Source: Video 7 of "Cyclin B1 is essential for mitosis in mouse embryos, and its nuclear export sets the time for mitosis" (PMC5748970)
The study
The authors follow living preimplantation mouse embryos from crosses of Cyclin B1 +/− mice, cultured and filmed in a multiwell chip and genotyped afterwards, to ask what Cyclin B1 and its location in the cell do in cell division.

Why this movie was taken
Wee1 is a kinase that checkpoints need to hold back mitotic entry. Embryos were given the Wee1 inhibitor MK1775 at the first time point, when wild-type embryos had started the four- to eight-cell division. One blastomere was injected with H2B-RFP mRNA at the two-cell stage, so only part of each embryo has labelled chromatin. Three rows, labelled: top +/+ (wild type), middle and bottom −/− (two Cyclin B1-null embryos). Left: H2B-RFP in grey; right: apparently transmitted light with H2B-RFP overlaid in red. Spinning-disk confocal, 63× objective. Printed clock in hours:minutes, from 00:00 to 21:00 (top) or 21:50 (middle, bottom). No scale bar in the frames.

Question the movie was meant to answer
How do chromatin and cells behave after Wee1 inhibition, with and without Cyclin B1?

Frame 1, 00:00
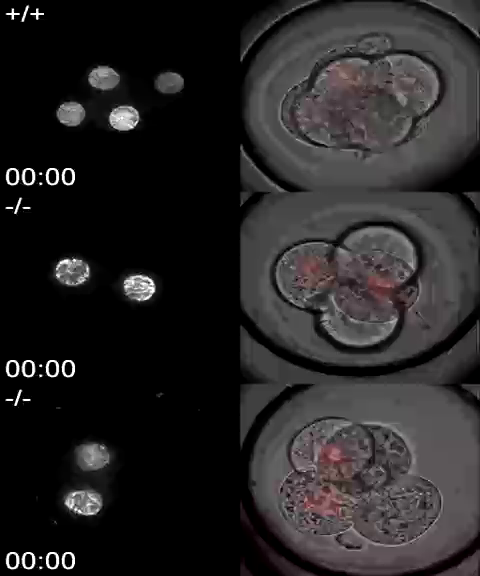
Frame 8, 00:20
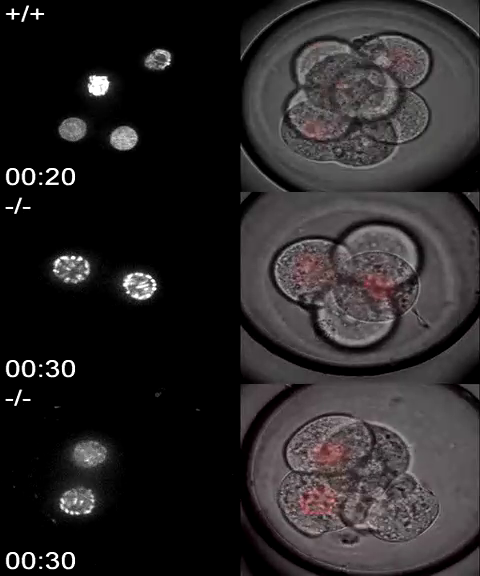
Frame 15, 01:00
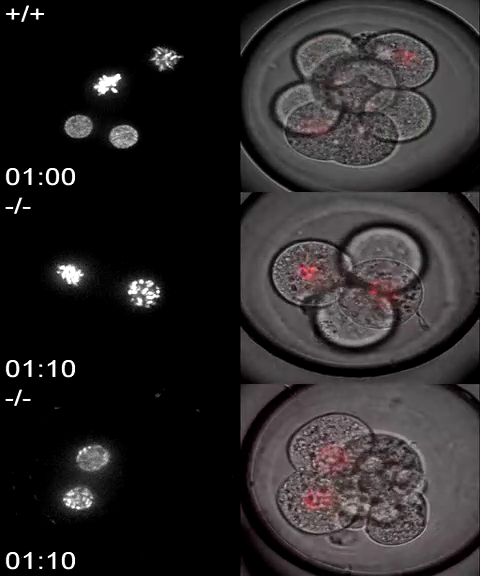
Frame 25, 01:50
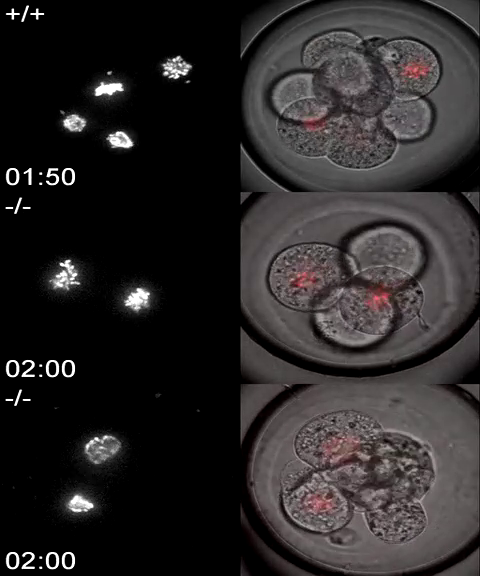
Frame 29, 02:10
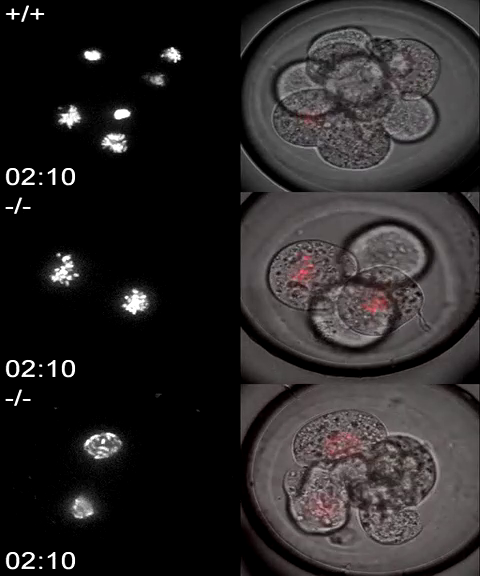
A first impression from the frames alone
Without Cyclin B1, chromatin condensation runs well ahead of chromosome gathering, giving a stretched prophase. Frames: three of four labelled null nuclei have coarse or clumped rim chromatin by 00:00-00:30. Chromosomes gather into a compact mass only at about 00:50, 01:40 and 01:40; the fourth nucleus shows rim patches from about 01:00 and contracts at 02:20-02:30. The late wild-type nuclei pass from granular at 01:30 to compact at 01:50, and the first wild-type entrant collapses within one 10-minute step. Established: Cyclin A2-Cdk can support early prophase events, and Cyclin B1-Cdk1 promotes envelope breakdown. Inference: null cells may wait in early prophase rather than simple G2, and Wee1 inhibition may lift the step to envelope breakdown. The coarse state was present at drug addition, so the drug did not start it.

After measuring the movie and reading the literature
Without Cyclin B1, early chromosome condensation lasts longer
In all four labelled nuclei of two mouse embryos lacking Cyclin B1, chromatin stayed in an early, coarse, condensed state for at least 50 minutes before gathering, against at most about 30 minutes in the wild-type nuclei of the same movie; the authors already reported the partial condensation, but I did not find a duration.

Before a cell divides, its chromatin condenses inside a round nucleus; then the envelope breaks down and chromosomes gather. The first reader proposed that Cyclin B1-null embryos stretch the first part.

The tests that would prove this as prophase arrest are missing: no envelope marker, phospho-H3 or kinase readout accompanies these movies. The nearest substitute, EB3 entry in one okadaic-acid-treated null cell (Video 5), does not support condensation running far ahead of breakdown.

The chromatin observation itself holds. In Video 7, 4 of 4 labelled null nuclei, from two embryos, stay above a texture index of 0.20 for at least about 50 minutes before collapse; 4 of 4 wild-type nuclei, from one embryo, take 30 minutes or less, two of them judged mainly by eye. At 0.15 the separation shrinks: the late wild-type pair take 40-50 minutes and one null is known only as at least 50. Three of four null nuclei are already coarse at drug addition, none of four wild-type nuclei. The wild-type cells are, however, at the 8-cell stage and the nulls arrested at four.

Other movies help in part. In untreated Video 2, 2 of 2 cleanly timed four-cell wild-type nuclei pass in one or two 10-minute steps, while 1 of 2 measured null nuclei stays condensed for about 145 minutes (80 at the stricter threshold), never gathers and relaxes. The other shows only a slow drift. In okadaic acid (Video 3) four of four null nuclei exceed the one wild-type nucleus measured, but at 0.20 only one by a large margin (20, 30, 30-40 and 80-90 against about 10 minutes).

So a prolonged prophase-like chromatin state is seen in these null nuclei. Its cause is untested. The authors name Cyclin A2 or residual maternal Cyclin B1. The idea that Wee1 inhibition lifts the block to breakdown is weak: the middle embryo is the paper's one case in thirteen with dispersal.

The source reports partial, reversible condensation in 5 of 6 arrested null embryos and initiation of prophase events after Wee1 inhibition; Figs. 1C and 2C show the clumped nuclei. I found no dwell times, though Figs. 3-7 and the Fig. S2 image were not viewed. Elsewhere, human cells lacking B cyclins and ENSA/ARPP19 linger in a prophase-like state and revert, and PLK1 inhibition gives a similar delay.

Verdict: real in the nuclei counted, mostly reported, with a small new timing comparison and no mechanism shown.

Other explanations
1. Residual maternal Cyclin B1 drives the partial condensation (0.35; compatible with the dwell). For: offered by the paper; blastomeres differ. Against: RNA in arrested embryos is bimodal, many near background; protein not measured.
2. Stage or arrest-age difference (0.15 as whole explanation). For: Video 7 compares 8-cell wild type with long-arrested 4-cell nulls. Against: stage-matched Video 2, but that is only 1 null against 2 wild-type nuclei, and the null nucleus was hours past its due time, so arrest age is not matched.
3. Focus, label, compression or late-movie noise (0.05). Against: normalised index, similar peaks in most nuclei, coarse clumps visible by eye. For: thresholds are not calibrated between movies, and bleaching raises the index late in Video 2.
4. MK1775 made the coarse state (below 0.1). Against: present at 00:00 and in untreated Video 2. Whether MK1775 changed its length is untested.
5. Chance asynchrony in Video 7 (0.1). Three null dwells are left-censored, and one (middle left, at least 50 min) does not exceed the longest wild type at 0.15.
6. Replication stress from Wee1 inhibition (0.05). Against: Video 2 is untreated.

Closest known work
Nearest: PMC5748970 (source, opened): same cells and movies; reversible partial condensation, initiation of prophase events, Cyclin A2 suggested. Left as new: only the dwell times, in few nuclei.
PMC7265243 (opened, passages): human cells without B cyclins; a fraction exit from prophase without envelope breakdown; with ENSA/ARPP19 also depleted they remain in a prophase-like state for a prolonged time, then revert; pre-breakdown length scored. Same phenotype; differs in cell type and in needing the second depletion.
PMC11962124 (opened, passages): PLK1 inhibition gives a prolonged prophase-like state with condensing chromosomes, intact envelope and low, slowly rising Cdk1 activity. Same state; different perturbation.
PMC3851588 (abstract only): cyclin B1 knockdown lengthens G2 and M transit in HeLa.

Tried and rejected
Drug as cause of the coarse state: rejected by Video 2. Stage mismatch as sole cause: weakened, not excluded. Focus, brightness and compression: unlikely.
Measurements against the reading: (a) overlap of one null with wild type at 0.15 in Video 7; (b) in Video 3 three of four null dwells are only 20-40 min at 0.20; (c) only 1 of 2 measured untreated null nuclei shows a clear episode; (d) Video 5: EB3 in/out ratio rises from 0.74 (frame 25) to 1.28 (frame 42) while H2B texture goes only 0.17 to 0.26 in a noisy channel and H2B still fills a round area, so breakdown can precede gathering; (e) the first wild-type entrant reached only 0.18 before collapse, so peak texture is not the same in every nucleus.
No use: transmitted light in Video 7 is too cluttered for the nuclear outline; failed or merged segmentations (wild-type late right at 00:20; bottom row) were not used. A third untreated wild-type nucleus (Video 2 top, 0.14 to 0.19 to collapse within frames 585-593) agrees but overlaps another nucleus. No statistical test was run: too few embryos.

